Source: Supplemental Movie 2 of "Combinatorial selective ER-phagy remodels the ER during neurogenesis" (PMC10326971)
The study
The authors differentiate human embryonic stem cells (H9) into neurons (iNeurons) by inducing NGN2, and ask whether and how receptors for selective autophagy of the endoplasmic reticulum (ER-phagy) act in these cells.

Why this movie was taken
To look at one ER-phagy receptor, FAM134C, in the projections of living neurons. Wild-type iNeurons at day 30 of differentiation express FAM134C-GFP (green; an ER membrane protein that can spread through the ER or form puncta) and mCherry-LC3B (magenta; a marker of autophagosomes), introduced by lentivirus. Three panels show the same field: merge (left), mCh-LC3B (middle), FAM134C-GFP (right). Spinning-disk confocal, one image every 30 s; 21 frames. Scale bar 10 µm. Yellow circles were added by the authors to point out places of interest. No clock is printed.

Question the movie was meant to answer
How are the FAM134C and LC3B signals distributed in the projections, how do they relate to each other, and does either change position over time?

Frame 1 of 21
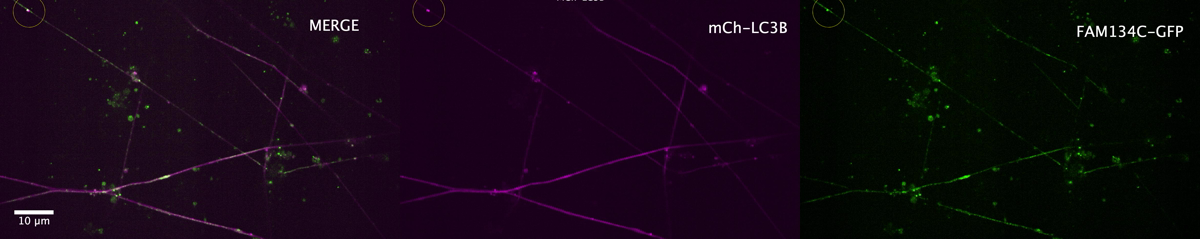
These are projections of human iNeurons, far from their cell bodies, in which a thin, continuous ER runs the length of each process. FAM134C sits in that ER through a membrane-bending reticulon-like domain and carries an LC3-binding motif. In other cells, clustering of such receptors helps pinch off ER fragments and hand them to a forming autophagosome, whose membrane holds lipid-bound LC3. In axons of other neurons, autophagosomes often form distally and ride dynein toward the soma, where most lysosomal degradation occurs. The movie asks whether FAM134C gathers with LC3B here, and whether the two move together.

At the start, mCh-LC3B fills the thicker processes almost evenly, so most of it is probably still cytosolic, with only a few compact foci. FAM134C-GFP instead traces thin processes faintly, as expected for tubular ER, and concentrates in puncta and one elongated patch along a thick process. On a thin process, the circled punctum carries both signals, making it a candidate ER-phagy autophagosome, though one frame cannot show that ER is enclosed or that it travels. Many FAM134C-positive spots and clusters lie off the processes with little LC3B; they may be cell debris or shed fragments, so they are weak evidence for ER-phagy.

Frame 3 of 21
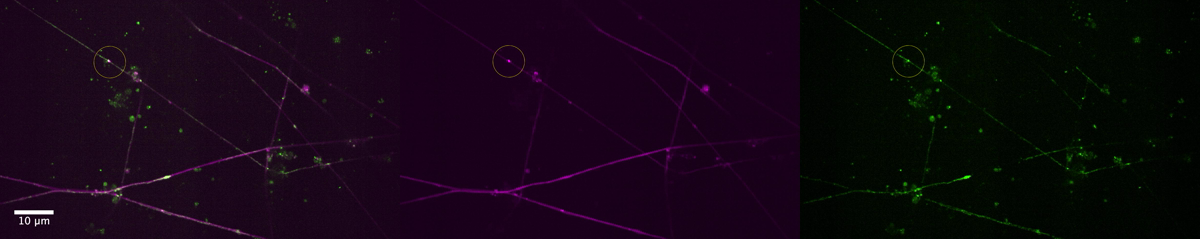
The circled autophagosome candidate is being driven along the thin process, with FAM134C and LC3B travelling together. It covers about 12 µm in each 30 s interval, always the same way, or roughly 0.4 µm/s. Diffusion would not carry an organelle that far and that steadily, so a microtubule motor is probably pulling it. In axons of other neurons, including NGN2-induced human ones, dynein mainly drives autophagosomes toward the soma (PMC10304398); no soma is in view here, so "retrograde" remains a guess. A second, uncircled focus with both markers shifts about 7 µm along the lower thick neurite toward the junction, so the first is probably not alone.

Because both markers keep coinciding over some 24 µm, chance overlap with a fixed ER spot is unlikely. FAM134C is probably on ER membrane held in or on the LC3B-positive organelle, though enclosure is still not shown.

The elongated FAM134C patch stays put, but just beyond it the thick neurite loses FAM134C over a sharply bounded stretch that reaches about 13 µm. LC3B there is unbroken and a FAM134C spot within the stretch keeps its brightness, so simple focus loss is unlikely. ER may have retracted, or the receptor may have moved along it; this is a guess. A shorter gap, about 7 µm, opens on the upper neurite.

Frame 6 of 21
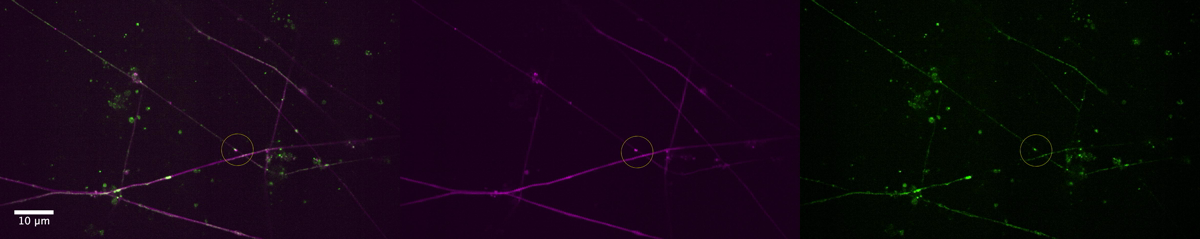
The FAM134C- and LC3B-positive organelle keeps moving the same way and speeds up, covering about 40 µm in 90 s without reversing. It averages roughly 0.3-0.4 µm/s over the first two intervals, then about 0.65 µm/s, and nears the crossing with the thick process. Such uneven progress fits a motor-driven cargo whose pauses are hidden between images; crowding near the cluster it passes early on may slow it, but that is a guess. As it passes, it comes right beside a stationary FAM134C spot and leaves it in place, so the two FAM134C pools stay distinct.

The traveller's FAM134C-GFP remains detectable, though weaker relative to LC3B than at the start. Because acid quenches GFP more than mCherry, any enclosed GFP is probably not yet in a strongly acidic lumen. GFP on the outer surface would also survive, so enclosure remains unproven.

A fainter LC3B focus now appears behind it on the same process, with no FAM134C above the process's own level. If it moves, it would be an autophagosome-like carrier without detectable receptor. The FAM134C gap on the thick neurite persists while LC3B there stays continuous, and the bright patch still ends at its edge; the upper neurite's gap has refilled.

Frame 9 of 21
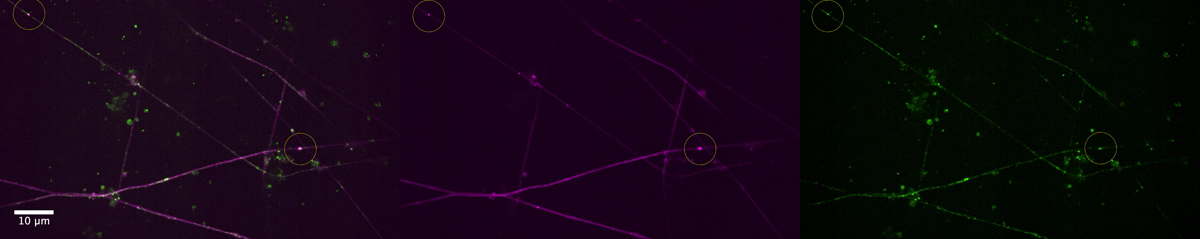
Two more organelles carrying both FAM134C and LC3B are now in transit, so such carriers recur. The first traveller stays on its thin process past the crossing with the thick neurite and follows the bend, covering roughly 17-19 µm per interval (about 0.6 µm/s). It is absent by the current frame, most likely because it has left the field. A second organelle, with stronger LC3B, appears on the extension of the thick process and moves about 12 µm in 30 s (0.4 µm/s) in the opposite direction. Both could be dynein cargo heading for different somata; without somata or microtubule polarity, this is a guess. A third double-positive punctum has appeared near the field edge on the first traveller's process.

Ahead of it, the fainter LC3B focus proves mobile: it follows the first traveller's direction at about 7 µm per interval (0.2-0.3 µm/s), with no FAM134C above the process itself. Not every LC3B carrier therefore has detectable FAM134C, as expected if autophagosomes carry different cargo.

The first traveller's FAM134C brightened again after the crossing, so its earlier dimming was probably fluctuation, not progressive acid quenching. On the thick neurite, FAM134C refills the long-standing gap within 30 s as the adjacent patch starts to dim; ER or receptor may be spreading out of the patch, but the images cannot show the route.

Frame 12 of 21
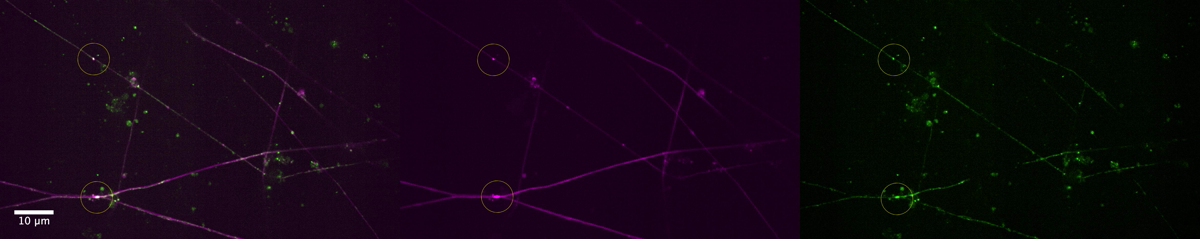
Both double-positive organelles are being hauled over long distances, and both now hesitate. On the thick neurite, the traveller runs about 22 µm per interval (0.75 µm/s) for two intervals, then covers only about 10 µm as it reaches the neurite junction and its cluster. Crowding or a microtubule discontinuity there may slow it. Its FAM134C-GFP is stronger than when it appeared and stays with LC3B, so there is no sign of acid quenching, though fixed signal at the junction may add to the latest spot. The third organelle takes the first traveller's direction at about 0.4 µm/s, then backs up roughly 3 µm, which suggests opposing motors on one cargo, as inferred for autophagosomes in other neurons (PMC10304398).

The LC3B carrier lacking clear FAM134C slows beside the cluster, then runs about 12 and 19 µm per interval (up to 0.65 µm/s). Clear FAM134C is thus not needed for fast transport.

The elongated FAM134C patch fades before the thick-neurite traveller reaches it. The earlier FAM134C gap beyond it then reopens at the same place and widens to about 14 µm while LC3B stays continuous. Because its first opening came with no traveller in view on this neurite, cargo passage is not required; recurrence at one site suggests a local weak point in the ER, which is a guess.

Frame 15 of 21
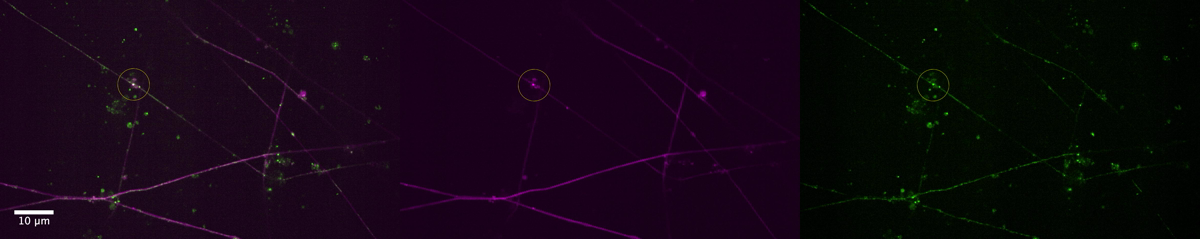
Both double-positive organelles resume their journeys, so their hesitations were pauses rather than arrest. The thick-neurite traveller leaves the junction with strong FAM134C and LC3B, showing that most of that brightness was its own, not fixed junction signal. It covers about 8 µm and then 12 µm per interval (0.27, then 0.4 µm/s) and takes one branch where the neurite splits. The thick segment may be a bundle of separate neurites, with the cargo kept to its own microtubules. It is absent by the current frame, probably having left the field.

The third organelle recovers from its reversal and moves forward about 2, 4 and 6 µm in successive intervals, as if one motor team is winning. It now overlaps the cluster the first traveller passed, so its FAM134C cannot be judged separately there. An LC3B focus with weak FAM134C appears beyond the bend for one image, probably the FAM134C-poor carrier seen earlier. On the outermost thin process, a bright LC3B focus with little FAM134C creeps about 1.5 µm per interval.

The FAM134C gap on the thick neurite refills within 30 s, so the loss is transient. LC3B and nearby fixed FAM134C spots hardly change, so focus explains it poorly. In fly axons lacking ER-shaping proteins, sliding ER can close a gap within minutes (PMC5576921).

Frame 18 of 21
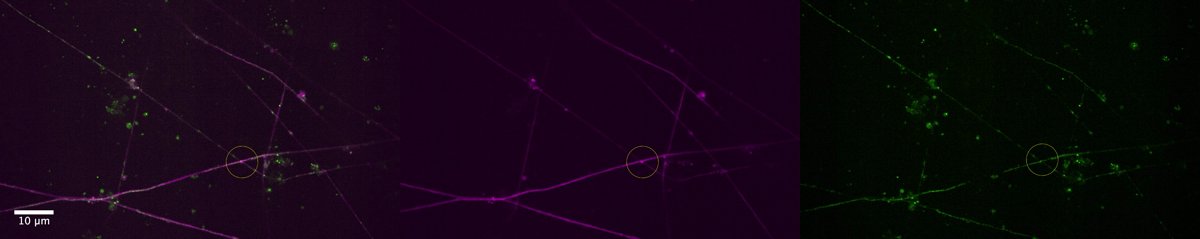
The third organelle frees itself from the cluster and is again hauled in the first traveller's direction. It covers about 9, 15 and 10 µm in successive intervals (roughly 0.3, 0.5 and 0.3 µm/s) without reversing, so its earlier back-and-forth was temporary and one motor team now dominates. Leaving the cluster resolves the earlier ambiguity, because FAM134C departs with LC3B while the cluster's own spots stay behind. It also passes a stationary LC3B focus without collecting it. Its FAM134C-GFP falls slightly relative to LC3B on the way to the thick neurite, but it stays within the range it had already shown, so this is no evidence of quenching; at the crossing the neurite's own signal obscures it.

A FAM134C gap about 10 µm long opens on the thick neurite within 30 s, at the same site as the earlier gaps, while LC3B there stays continuous and a neighbouring FAM134C spot stays visible. Focus loss is therefore unlikely; transient ER retraction or redistribution of the receptor is possible. No double-positive traveller is seen crossing that stretch, so cargo passage is again not required.

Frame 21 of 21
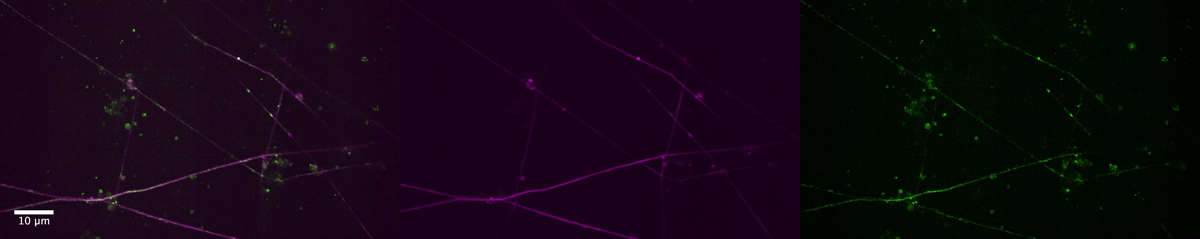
The third organelle keeps being hauled forward past the thick neurite, covering about 11 and then 16 µm per interval (0.37, then 0.55 µm/s). It follows the bend the first traveller took and is gone by the current frame, probably out of the field. Its LC3B moves clearly. Its FAM134C is less certain, because both imaged positions overlap fixed FAM134C spots, although the second spot brightens as it arrives.

Fresh traffic appears on the upper neurite as two separate organelles, both visible in the same image and both moving opposite to the third. The first, an LC3B focus with weak FAM134C, shifts about 17 µm in 30 s (0.57 µm/s) and is then lost toward the field edge. The second, strong in both markers, appears at the branch point and moves about 14 µm (0.47 µm/s) with its FAM134C. Relative to LC3B, it carries several times more FAM134C than the first. LC3B carriers on one neurite, under the same imaging, thus differ in FAM134C, which could reflect different cargo or different stages.

FAM134C puncta on a nearby thin process stay put, and the thick-neurite gap refills after about a minute, so that loss was again transient. Enclosure of ER and direction relative to the soma remain unproven.

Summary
In these iNeuron projections, FAM134C spreads through the thin axial ER and also gathers in puncta. LC3B is mostly diffuse, probably cytosolic, with compact foci that are candidate autophagosomes. Several organelles carrying both proteins are hauled along the processes, typically at 0.3-0.75 µm/s, which fits microtubule motors rather than diffusion. Other LC3B foci move with little or no detectable FAM134C.

The first organelle covers about 65 µm of a thin process by 2.5 min, passes a stationary FAM134C spot without collecting it, and is gone by 4 min. A second, seen from 3.5 min on the extension of the thick neurite, moves the opposite way, slows at the neurite junction around 5.5 min and is gone by 7 min. A third follows the first one's route, backs up briefly near 5.5 min, merges optically with a cluster at 7 min, then continues and is gone by 10 min. Between the first and third, an LC3B focus without clear FAM134C runs the same route from 2.5 min, probably to 6.5 min. Two organelles with different FAM134C content appear on the upper neurite near the end. Departures probably mean leaving the field.

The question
The movie answers clearly for position and movement, but only partly for the relationship. FAM134C occupies axial ER, fixed puncta and mobile puncta; LC3B fills the processes and forms sparse foci. The two travel together over tens of micrometres, shown best by frames 1-8, by the thick-neurite traveller in frames 8-14, and by the third organelle leaving the cluster after frame 15. Association is selective in both directions: many FAM134C spots lack clear LC3B and stay put, and some moving LC3B foci lack clear FAM134C. Joint travel suggests ER-phagy autophagosomes, but the movie does not show ER capture, enclosure or degradation, nor direction relative to the soma.

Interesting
1. FAM134C disappears from the same stretch of the thick neurite three times, over about 10-15 µm, and refills each time, while LC3B stays continuous (frames 2-8, 11-12 and 18-19). The first loss lasts about 3 min, the others about a minute. An adjacent bright patch fades around the first refill. The events are certain and focus is an unlikely cause, because nearby fixed spots hold their brightness. Confidence is low on whether axial ER retracts or FAM134C redistributes. Two gaps open with no traveller seen crossing, so cargo passage is not required. A second ER-membrane marker and an ER-lumen marker, with photobleaching beside the gap, would separate these.

2. The travellers slow at a junction or cluster, and one reverses briefly before resuming. Opposing motors or local obstacles could cause this. The pauses are fairly certain, the cause is not. Faster imaging with EB3 comets, labelled microtubules and dynein or kinesin inhibition would test it and define direction.

3. Moving LC3B foci differ in FAM134C content, from none detectable to strong, even on the same neurite. They may carry different cargo or be at different stages. Where GFP persists, it is either not yet in strong acid or on the outer face. Confidence is high for the variation, though faint foci limit detection, and low for the explanation. An LC3-binding mutant, an ER-lumen marker, a pH-sensitive tandem tag and LAMP1 co-imaging would help.

